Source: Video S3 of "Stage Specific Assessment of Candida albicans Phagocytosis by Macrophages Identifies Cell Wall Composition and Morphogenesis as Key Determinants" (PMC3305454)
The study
The authors film mouse macrophages with wild-type, UV-killed or mutant C. albicans (cell wall glycosylation or yeast-hypha switching defects) and analyse separate stages of phagocytosis, including macrophage migration and engulfment.

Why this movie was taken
It is an example for the migration analysis. J774.1 macrophages (mouse cell line) contain LysoTracker Red, which stains acidic organelles (red). Fungal cells were stained with FITC before being added (green), three per macrophage. The grey image appears to be transmitted light. Single panel; the thin red and green lines are probably software tracks, but their colours are not explained. Unsure: the caption says UV-killed yeast, while the main text links this video to a figure of live wild-type C. albicans. In the standard assay, images were taken every 1 min for 6 h at 37°C; the period covered here is not stated, and some file frames are repeats. No clock or scale bar.

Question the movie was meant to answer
How does an individual macrophage move over time among C. albicans cells, and is its path related to their positions?

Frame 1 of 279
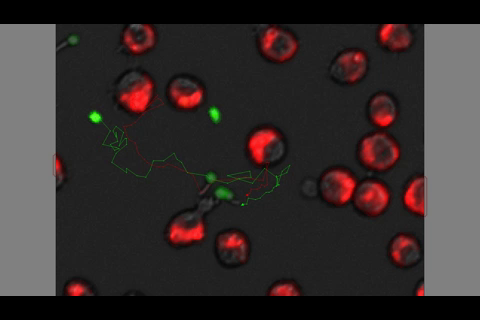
One J774.1 macrophage is already reaching for *Candida albicans* here, while most of the others are rounded and separate. A macrophage crawls by pushing out actin-driven protrusions. From other work, receptors such as dectin-1 bind fungal wall sugars on contact, actin then drives engulfment, and the phagosome matures by fusing with acidic lysosomes, the compartments LysoTracker marks. The experiment asks whether a macrophage's path before contact is related to where the fungi lie, as guidance by a diffusible cue would predict, or is a random walk that meets them by chance.

The rounded macrophages often mass their acidic organelles on one side, leaving a darker zone that probably holds the nucleus. The polarised one extends a lysosome-poor protrusion toward a small group of FITC-stained fungi (one round, one brighter with a fainter cell against it), with its acidic organelles packed at the opposite end. Contact is not certain, and I see no clear engulfment in the close-up.

Several weakly stained fungi carry thin unstained filaments, probably germ tubes. FITC was applied beforehand, so wall made later would be unlabelled. That favours live, growing *Candida* over UV-killed yeast, at least for these cells; two brighter, compact cells show no filament. The tracks are already drawn across the field, so they cannot yet be read as movement.

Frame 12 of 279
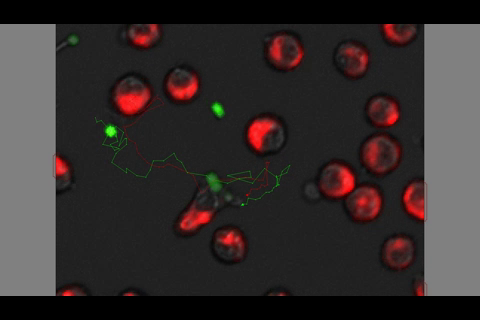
The polarised macrophage has gone from reaching to pulling itself up to the fungi. Its thin stalk shortens and broadens into a wide front against them, while the body and its packed acidic organelles follow behind, as expected if actin pushes the front and myosin contracts the rear. Contact, uncertain before, is now likely: midway through, one FITC-stained cell shifts abruptly to lie against its neighbour, leaving a fainter one apart, probably tugged by the macrophage. Stain still lies outside the organelle-rich body, so engulfment is not shown. Because contact may predate the movie, this approach cannot test guidance at a distance.

The isolated bright yeast also moves, and its path follows the start of one drawn track, so that track can now be read as a fungal path. *Candida* yeasts do not crawl; convection or a thin process from the nearby macrophage could move it. The filamented fungus far away stays put, arguing against stage drift. Most other macrophages stay round and make only short shifts.

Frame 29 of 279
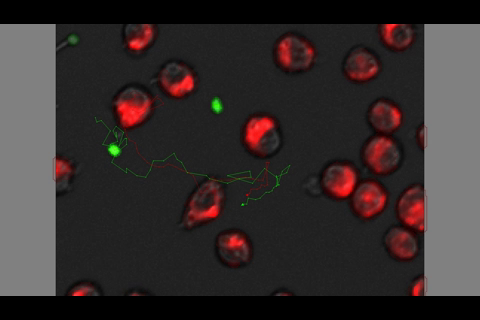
The polarised macrophage appears to be finishing engulfment of the fungi at its front. Their FITC stain first moves inside the front of the cell outline, then disappears between successive time points, while the macrophage retracts its broad front and becomes a compact teardrop with a narrow tail. LysoTracker-positive organelles, previously packed at the rear, now extend forward around a stain-poor centre, which could be a new phagosome or simply the nucleus. Phagosome acidification dims FITC, but the stain also weakened and recovered before vanishing, so fungi leaving the focal plane may explain the loss; internalisation is likely, not proven.

The large macrophage near the bright yeast moves toward it and develops a point on that side. The yeast shifts sideways and then away, continuing along its track. A faint unstained structure lies between them, either a macrophage process or newly grown fungal wall. A tether could explain the yeast's motion, so this approach does not yet show guidance by a diffusible cue.

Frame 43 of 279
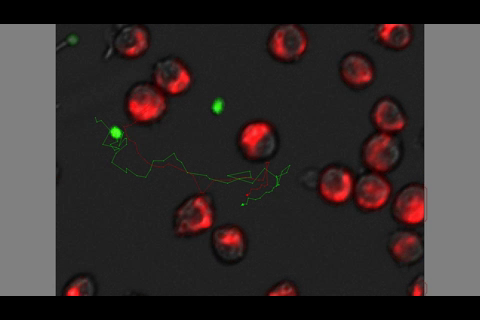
The large macrophage loses its polarity toward the bright yeast. Its point retracts, it rounds up, and it shifts sideways by about a quarter of its diameter until it touches the neighbouring macrophage, so proximity to a fungus does not fix its direction here. The yeast first drifts outward, then swings back and follows the macrophage in the last two steps. The other isolated yeast only turns in place, so bulk flow is unlikely and a thin tether is more plausible, though none is visible. The drawn macrophage track makes a much longer, sharp detour here. Its apex lies between the two touching cells, where their joint centre falls, so the software probably merged the pair; the cell itself turns aside far less than its track suggests.

The teardrop macrophage draws in its tail and backs slightly away from where its prey vanished, probably as its front actin disassembles after feeding. No FITC returns, which fits internalisation without proving it. Its acidic organelles still ring the stain-poor centre, with no clear acidified phagosome.

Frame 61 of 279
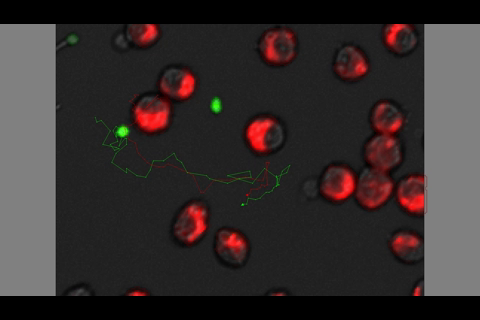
The large macrophage begins to turn toward the yeast side, and its inside reorganises first. Its LysoTracker-positive organelles, spread across the cell before, gather in the half facing the bright yeast and the open field, leaving the nucleus-like zone behind. The cell then slips that way by about a quarter of its diameter, still touching its neighbour, which moves with it. Microtubule motors could be repositioning the organelles, but the cell may simply have rolled. It stays round, without a clear leading protrusion.

The yeast wobbles, then steps toward the macrophage at the end, narrowing their gap. Both cells therefore contribute to the approach, which still favours a fine tether, though none is visible. The other bright yeast only pivots; of the two macrophages closest to it, one edges slightly away while the one touching the large macrophage comes nearer, so proximity gives no common response.

The teardrop macrophage backs off further and becomes oval. FITC stays absent, and its acidic organelles collect along one side without outlining a phagosome, so the prey's fate remains unresolved.

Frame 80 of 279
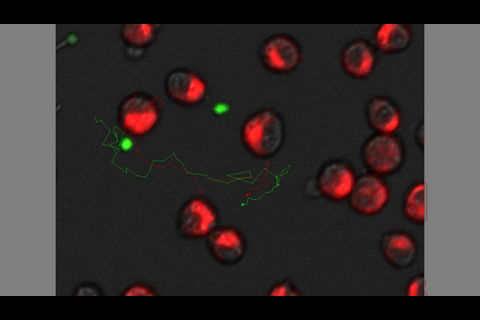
The large macrophage releases its neighbour and resumes closing on the bright yeast, but the two do not move in step. The yeast first slips away while the macrophage hardly moves, then returns as the macrophage breaks contact and crawls toward it, and finally slides farther along its track with the macrophage close behind. That first slip weakens the case for a simple taut tether; a slack tether or local fluid movement remains possible. They end almost touching, but the yeast stays bright outside the cell body, with no visible phagocytic cup. The macrophage remains round, so any actin protrusion driving it is probably too thin or flat to resolve. Its acidic organelles stay in one half while it moves obliquely to that half, so their position is not a reliable compass.

The other yeast turns by about a right angle, uncaptured, as the released neighbour edges nearer. The former teardrop macrophage becomes angular, then rounds up against another macrophage; its FITC stays absent.

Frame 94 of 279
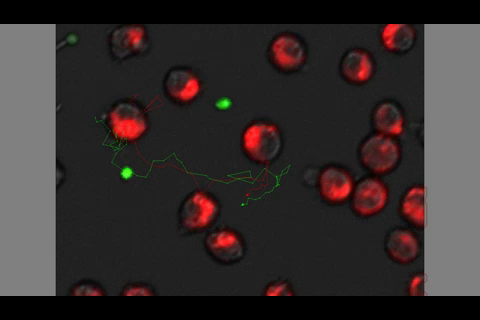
The macrophage loses its near-contact with the bright yeast, so that encounter did not lead to stable binding or engulfment. The yeast slides away in two quick steps, then turns sideways toward the open field in a third, larger one. The macrophage creeps more slowly toward the yeast's earlier positions, and the gap widens to about half a macrophage diameter. In the last step, it still edges sideways while the yeast goes the other way. It stays round, with no resolved protrusion toward the yeast and its acidic organelles still in the half facing it.

Because the yeast moves ahead of the macrophage, a pulling tether explains this poorly; a push from an unseen thin process or local fluid motion is possible. The filamented fungus stays fixed, arguing against drift of the field. The macrophage could be sensing a cue with a lag, but this stretch fits continued crawling equally well.

The other yeast swings upright and back near its position, still uncaptured. A macrophage far from both bright yeasts becomes angular and crawls farther into view, showing that shape change does not require fungal contact.

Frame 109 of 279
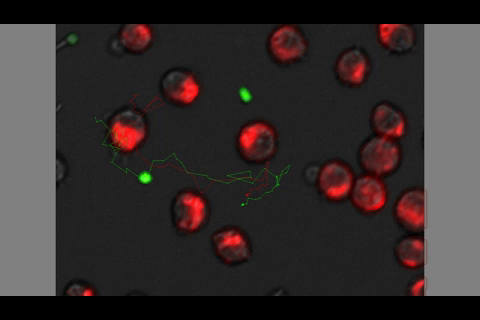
The large macrophage resumes following the bright yeast. The yeast first edges back toward it, then slides away along its track in two steps; over those same steps the macrophage crawls after it and its near side narrows slightly. The gap ends almost unchanged, with no capture. The macrophage now advances with its LysoTracker-positive organelles in front and the nucleus-like zone behind. A faint unstained wisp appears briefly beneath it, possibly a thin protrusion, but I cannot trace it to the yeast.

The other yeast now travels about one and a half of its own lengths and turns, although no macrophage visibly touches it. This weakens my earlier argument against fluid motion: both loose yeasts end up displaced roughly the same way, while the filamented fungus stays fixed. Their steps are not synchronous, however, so one uniform current is unlikely.

The distant angular macrophage rounds up, and the small unstained round body that was beside it before it spread reappears at its edge. Following fits guidance, but shared motion or an unseen contact remains possible.

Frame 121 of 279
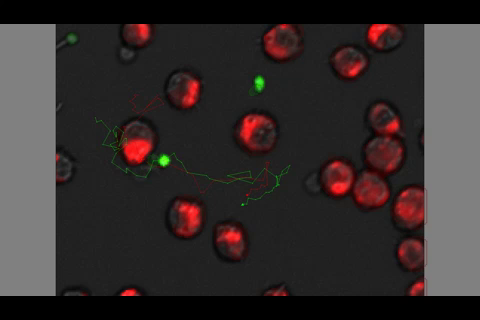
The large macrophage turns its drift into a real approach, closing to almost touching the bright yeast, though it still does not capture it. Both cells contribute: the yeast makes two short steps toward the macrophage's side, and the macrophage then advances and narrows toward the gap, its acidic organelles packed into that front. Thin unstained wisps appear beneath and behind it just before this advance, probably an actin protrusion and a retraction fibre, but none can be traced to the yeast. In the last step the yeast slips onward and the macrophage follows, keeping the gap small.

The other yeast rotates and shifts, with a net displacement much like the bright yeast's, so local fluid motion remains plausible. The macrophage moves at a clear angle to that drift, so shared flow alone does not explain its path; guidance or intermittent contact gains weight. The faint stain trailing both yeasts marks their previous positions, so it is probably frame carry-over, not budding.

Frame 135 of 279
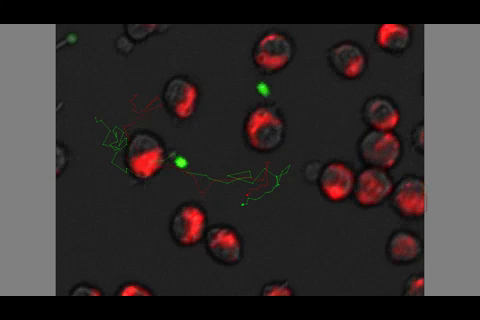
The large macrophage keeps trailing the bright yeast but again fails to catch it. The yeast first slips obliquely outward while the macrophage shifts sideways, opening the gap; the macrophage then crawls toward it and roughly keeps pace over the last two steps. Its LysoTracker-positive organelles stay in the yeast-facing half. A faint unstained wisp now accompanies the yeast on its macrophage-facing side. Because it travels with the yeast, it could be newly grown fungal wall, which FITC added beforehand would miss, or the tip of a fine macrophage process. I cannot trace it to the macrophage, so it does not prove a tether.

The other yeast rotates and shifts only slightly, while the macrophages on both sides of it close in, each narrowing its gap to about half or less. Small unstained wisps appear on the near edge of each, but neither visibly touches it. Such convergence would fit guidance, but other macrophages shift similarly with no stained fungus nearby, so chance crawling remains possible.

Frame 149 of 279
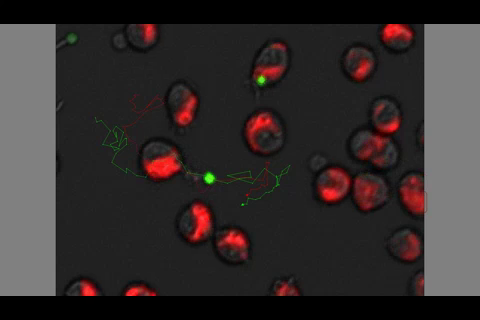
The macrophage above the other yeast makes the movie's clearest approach and capture. It first stretches from round to pear-shaped, sending a tapered front with LysoTracker-positive organelles toward the yeast. The yeast turns crosswise at the tip, then quickly shifts into the cell outline, and the macrophage shortens to an oval carrying it at one edge. Actin-driven extension followed by contractile retraction would fit. The stain looks smaller and rounder, so the yeast may be partly enclosed or seen end-on. It remains bright beside the acidic organelles, with no sign yet of strong phagosome acidification. The equally close macrophage opposite responds too, but weakly: it becomes slightly pointed on the yeast's side, with faint unstained wisps, then rounds again once the yeast is gone.

The large macrophage narrows toward its yeast and advances, but the yeast slides ahead and the gap widens. The unstained wisp again follows the yeast, still not traceably joined to the macrophage.

In the distant cluster, one macrophage becomes two-lobed at the end, possibly dividing.

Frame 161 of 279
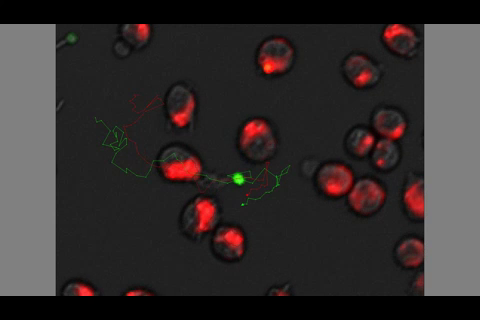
The macrophage that captured the other yeast now encloses it and probably acidifies the phagosome within a few time steps. The fungus moves inward from the cell edge, its FITC signal falls, and LysoTracker signal rises at the same compact spot. FITC dims at low pH while LysoTracker accumulates there, so the opposing changes fit proton pumping and lysosome fusion better than focus loss; overlying lysosomes could add some signal. The macrophage then rounds up, its capture finished.

The large macrophage elongates and advances toward the bright yeast, which again moves ahead. The unstained wisp lengthens and now nearly bridges the gap from the macrophage's front to the yeast. It is therefore probably a thin macrophage protrusion, pushing or carrying the yeast, rather than fungal wall. If so, much of the "chase" reflects contact, not guidance at a distance.

In the distant cluster, the two-lobed macrophage separates into two smaller cells, each with acidic organelles, supporting division.

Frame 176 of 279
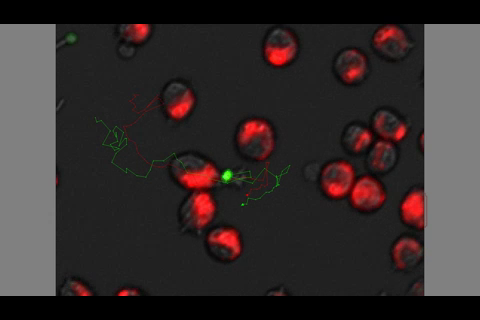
The large macrophage now draws the bright yeast in toward itself. Its front and the unstained wisp first extend together while the yeast moves slightly ahead. The yeast then sidesteps toward the round macrophage above and, in the last step, jumps back almost to the large macrophage's organelle-filled front. The wisp now reaches beyond the yeast. A thin macrophage protrusion with the yeast bound to it would explain this: rearward actin flow or retraction could carry the yeast back. A fungal filament that swung around is less likely. The yeast remains bright and outside the cell body, so this is probable capture without engulfment yet. The macrophage above stays round, its acidic organelles on the far side, even when the yeast passes close.

In the macrophage that ate the other yeast, the FITC signal fades to just above background while LysoTracker stays intense at the same place, strengthening the case for phagosome acidification.

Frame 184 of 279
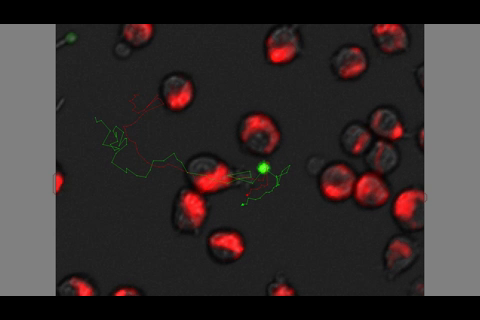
The bright yeast slips away from the large macrophage instead of being engulfed, so my "probable capture" was at most a brief hold. From beside the organelle-filled front, the yeast jumps outward by about half a macrophage diameter in a single step, then turns toward the round macrophage above, ending close to its edge but outside it and still bright.

The large macrophage continues to crawl. Its front first stretches into a taper after the yeast, then shortens while its rear moves forward, as expected from actin-driven extension followed by contraction of the body. The unstained wisp stays near this front as the yeast leaves it, which supports a macrophage protrusion over fungal wall. An unseen fine process could still link the two, but weak adhesion, a push or local fluid motion would explain the jumps as well. The macrophage still touches its lower neighbour; the drawn track dips toward that neighbour although the cell does not, so the dip probably comes from tracking the touching pair as one.

The upper macrophage sends out no visible protrusion and edges slightly away, its lysosome-poor zone facing the yeast. At the far side of the field, another macrophage becomes pear-shaped with no stained fungus nearby, so polarisation alone is not evidence of fungal guidance.

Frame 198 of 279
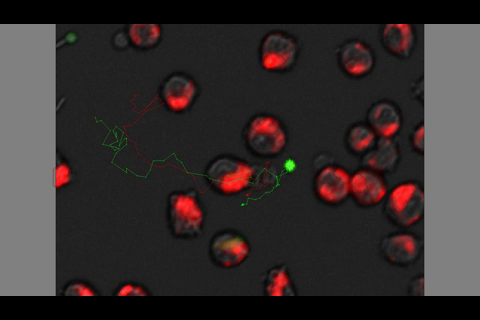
The large macrophage breaks free of its lower neighbour and drives on after the bright yeast, now behind a clearer front. The yeast moves outward in three steps, the first the largest, and an unstained, ruffled zone spreads ahead of the organelle-filled body, nearly reaching it. The body then advances into that zone while the yeast slips farther on, beyond its visible edge. This broad, textured front is probably an actin-rich lamella that excludes acidic organelles, which strengthens the macrophage reading of the unstained wisp. It could be nudging the yeast forward, so guidance and contact remain hard to separate.

At the end, a macrophage below shows a diffuse FITC band as its LysoTracker signal drops there. No stained fungus enters it in view, so the stain probably belongs to earlier prey. Loss of phagosome acidity would explain both changes, but cell rotation or refocusing could too. In the distant cluster, one of the two cells left by the apparent division loses most of its LysoTracker signal, possibly from defocus or damage.

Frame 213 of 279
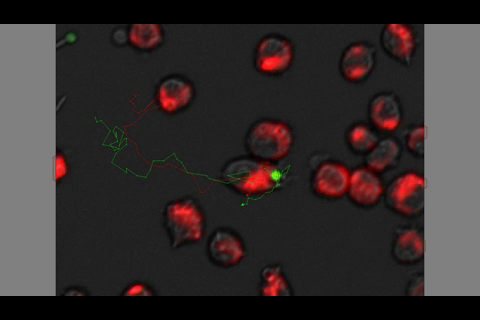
The large macrophage finally gets the bright yeast onto its body, probably starting capture. The yeast reverses over two steps, crossing the ruffled zone back to the organelle-filled front while that front advances to meet it. In the next step it comes to lie over the edge of the LysoTracker-positive region, with unstained ruffles still extending beyond it. A yeast bound to the lamella and carried back by rearward actin flow fits this better than uniform fluid motion. The FITC signal remains strong and no LysoTracker-positive ring is resolved, so the yeast may still be on the surface or in a phagosome not yet acidified. This final pull-in reflects contact and cannot show guidance at a distance.

The upper macrophage now touches the large one. A faint unstained wisp lies briefly between its edge and the yeast, but it makes no clear bid for it. The drawn track jumps toward this neighbour about now, again probably because the touching cells were tracked as one. Below, the FITC band vanishes while LysoTracker stays weak, which favours rotation or refocusing over the loss of acidity I proposed. The dim cluster macrophage regains some LysoTracker signal, arguing against lasting damage.

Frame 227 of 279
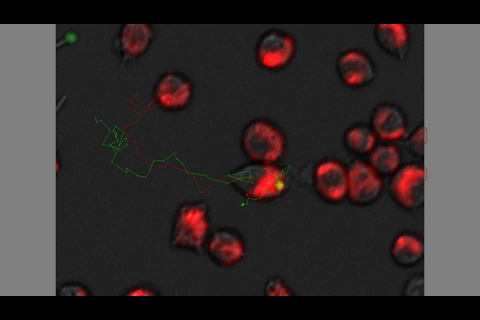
The large macrophage now takes in the bright yeast and probably starts acidifying it. The yeast first stays at the rim of the organelle-filled front, with a small unstained ruffle beyond it, so last time it was probably bound at the surface. It then shifts inward and LysoTracker signal rises at the same spot. By the end its FITC has fallen by more than a third, while LysoTracker-positive cytoplasm extends around its outer side and the ruffles shrink to a smooth edge. This order fits actin closing a phagocytic cup, followed by proton pumping and lysosome fusion, as in the earlier capture. The filamented fungus outside brightens over the same steps, which argues against general bleaching but suggests a change of focus or exposure; local focus or overlying lysosomes could therefore still contribute.

The macrophage keeps its tapered rear, so it has not yet rounded up. From here the yeast is cargo, and its track can no longer be read as an independent target.

Below, another macrophage turns angular without a stained fungus nearby, so shape change again needs no visible prey.

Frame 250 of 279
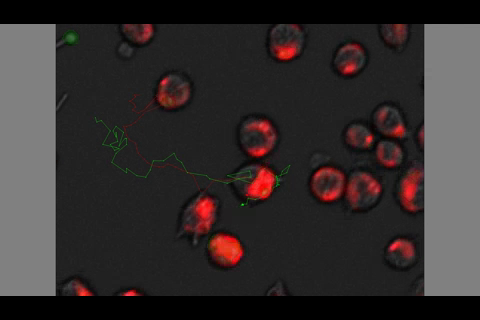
The large macrophage finishes handling the bright yeast, switching from pursuit to processing its cargo. The yeast's FITC halves in the first step and then settles at a faint level as it moves in from the rim, deep among the LysoTracker-positive organelles. This supports internalisation and acidification, although the dense organelles could also mask the stain. The macrophage then draws in its tapered rear, rounds up and backs slightly away from its former front, as the first captor did after feeding. The trapped yeast moves with it.

Faint FITC spots also appear within LysoTracker-positive regions of two other macrophages: the second captor, whose prey had nearly faded, and the large macrophage's former neighbour, which took in no stained fungus in view. A change of focus or exposure probably reveals them, so ingested stain is dimmed rather than destroyed.

Below, the angular macrophage polarises toward the large one, its acidic organelles gathering in the forward half while a thin retraction fibre trails behind. It has no stained free prey ahead, so directed-looking crawling again needs no visible fungus.

The macrophage beside it first concentrates its LysoTracker signal, then abruptly shows both LysoTracker and diffuse FITC across the cell. Because both rise together, rotation or a change in focal level explains this better than loss of acidity; earlier prey probably supplied the FITC.

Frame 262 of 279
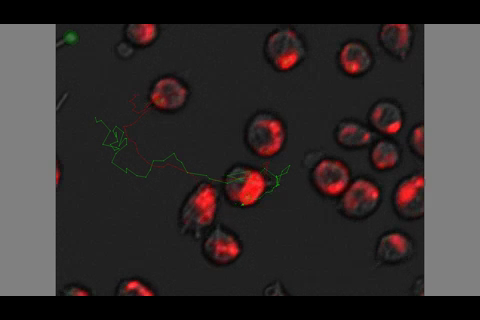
The large macrophage keeps backing away from its former front, carrying the yeast as cargo. The faint FITC spot moves with the LysoTracker-positive mass toward the cell's lower side, following the last part of the yeast's track. This co-movement supports internalisation, although dense organelles still prevent a phagosome boundary from being resolved. A short point persists on the former front side, probably a retraction fibre. The upper macrophage moves off and a gap opens between them.

The angular macrophage below elongates toward the large one, with acidic organelles forward and thin fibres trailing, consistent with actin pushing the front while rear adhesions peel away. Its target, if any, is not a free stained fungus.

Its neighbour abruptly loses both FITC and most LysoTracker signal, then keeps a pointed, organelle-poor tip. The joint rise and fall supports reorientation or a focal change over a pH change. In the distant cluster, a small macrophage stretches toward its neighbours, again without visible prey.

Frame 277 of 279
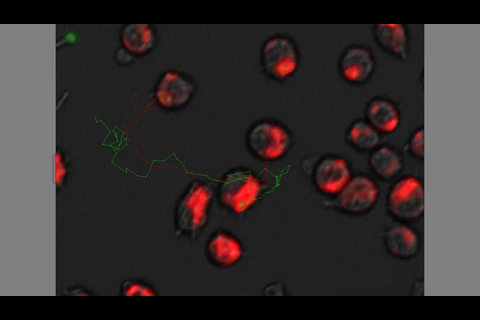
The large macrophage carries its cargo a little farther, then nearly stalls. Its LysoTracker-positive organelles gather into a compact oblique band, leaving the nucleus-like zone behind, while its body bulges around the faint FITC patch at the lower pole. Dim FITC inside intense LysoTracker still fits an acidified phagosome, and the patch keeps moving with the cell even when the fixed end of the drawn track beside it is discounted. The fibre on its former front fades by the end.

The angular macrophage stops gaining on it. Below, its neighbour withdraws its tip and abruptly rounds up with LysoTracker across the whole cell, probably by contraction and rotation. In the cluster, the small stretched macrophage also rounds up, while another shows a thin, organelle-poor process. At the field edge, an unstained filament has lengthened slowly and steadily since early in the movie without its base moving, so it is probably a live *Candida* hypha growing at its tip.

Overall, the macrophage's path largely followed the yeast's before capture. Repeated near-contacts, and similar crawling without visible prey, leave guidance at a distance plausible but unproven.

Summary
J774.1 macrophages crawl, probe and take up *C. albicans*, and LysoTracker-positive organelles then gather around the prey. Actin probably pushes the front and contraction brings up the body; digestion itself is not shown. Times are frame numbers, because the movie has no clock. The file holds 62 distinct images, about an hour if the standard 1 min interval applies.

One macrophage already reaching for fungi at frame 1 probably engulfs them by frame 29, then rounds up. The large tracked macrophage first turns aside from its bright yeast (frame 43), then resumes closing on it (61–80). It follows through repeated near-contacts (94–184) and advances a ruffled front (198). It pulls the yeast onto its body by frame 213. FITC then dims within LysoTracker-positive cytoplasm (227–250), and the cell rounds up and backs away with its cargo (250–277). A second macrophage stretches to the other bright yeast and captures it by frame 149, and the FITC has nearly faded by frame 176, with a faint spot visible again from frame 230. One macrophage in the distant cluster apparently divides (149–161).

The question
Before frame 61 the macrophage's steps show little relation to the yeast. From 61 to 198 they point at the yeast's current position far more than chance timing would give (mean cosine of the angle 0.76, against 0.31 when the yeast's bearings are shuffled in time). The macrophage moves about two cell diameters, while the other macrophages that could be followed end within about a third of a diameter of where they began. The movie therefore answers the descriptive part clearly: for this macrophage, the two paths are related. The sharp detours in its drawn track (about 43–71, 172–184 and 207–230) coincide with touching neighbours and probably come from tracking two cells as one.

It answers the cause only partly. Guidance by a fungal cue would fit, but the yeast also moves, and an unstained protrusion may push or hold it (161–213). The macrophage turned aside early (43), an equally close macrophage responded only weakly to the other yeast (149), and others polarised without visible prey (184, 227). One followed pair cannot exclude contact.

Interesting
1. The yeast repeatedly slips ahead of its pursuer. Thin macrophage protrusions may displace prey before binding it firmly (moderate confidence); local flow also remains possible. Membrane-labelled macrophages, actin inhibition and beads as flow markers would separate these.

2. In the second captor, FITC falls to about a third as LysoTracker rises at the same spot within two images (149–158), and the tracked yeast dims similarly (213–250) while an outside fungus brightens. This suggests phagosome acidification soon after closure (fairly confident for the first, less for the second, where organelles may mask the stain). In peritoneal macrophages, LysoTracker reaches dead *C. albicans* faster than live and penetrates the dead cell (PMC4324242), so this speed would fit non-viable yeast. Bafilomycin, with a pH-insensitive second dye on the yeast, would test it.

3. The two bright yeasts never visibly form filaments, whereas dimmer fungi carry them and an unstained filament at the field edge lengthens steadily from its tip throughout. In the study's live-fungus movie S1, by about 1 h many dim free fungi have long filaments while some intensely stained compact ones have none. Live, growing fungi probably coexist with dead or dormant ones, so neither the caption nor the main text need describe every cell (moderate confidence). A viability dye and fresh wall stain would tell.

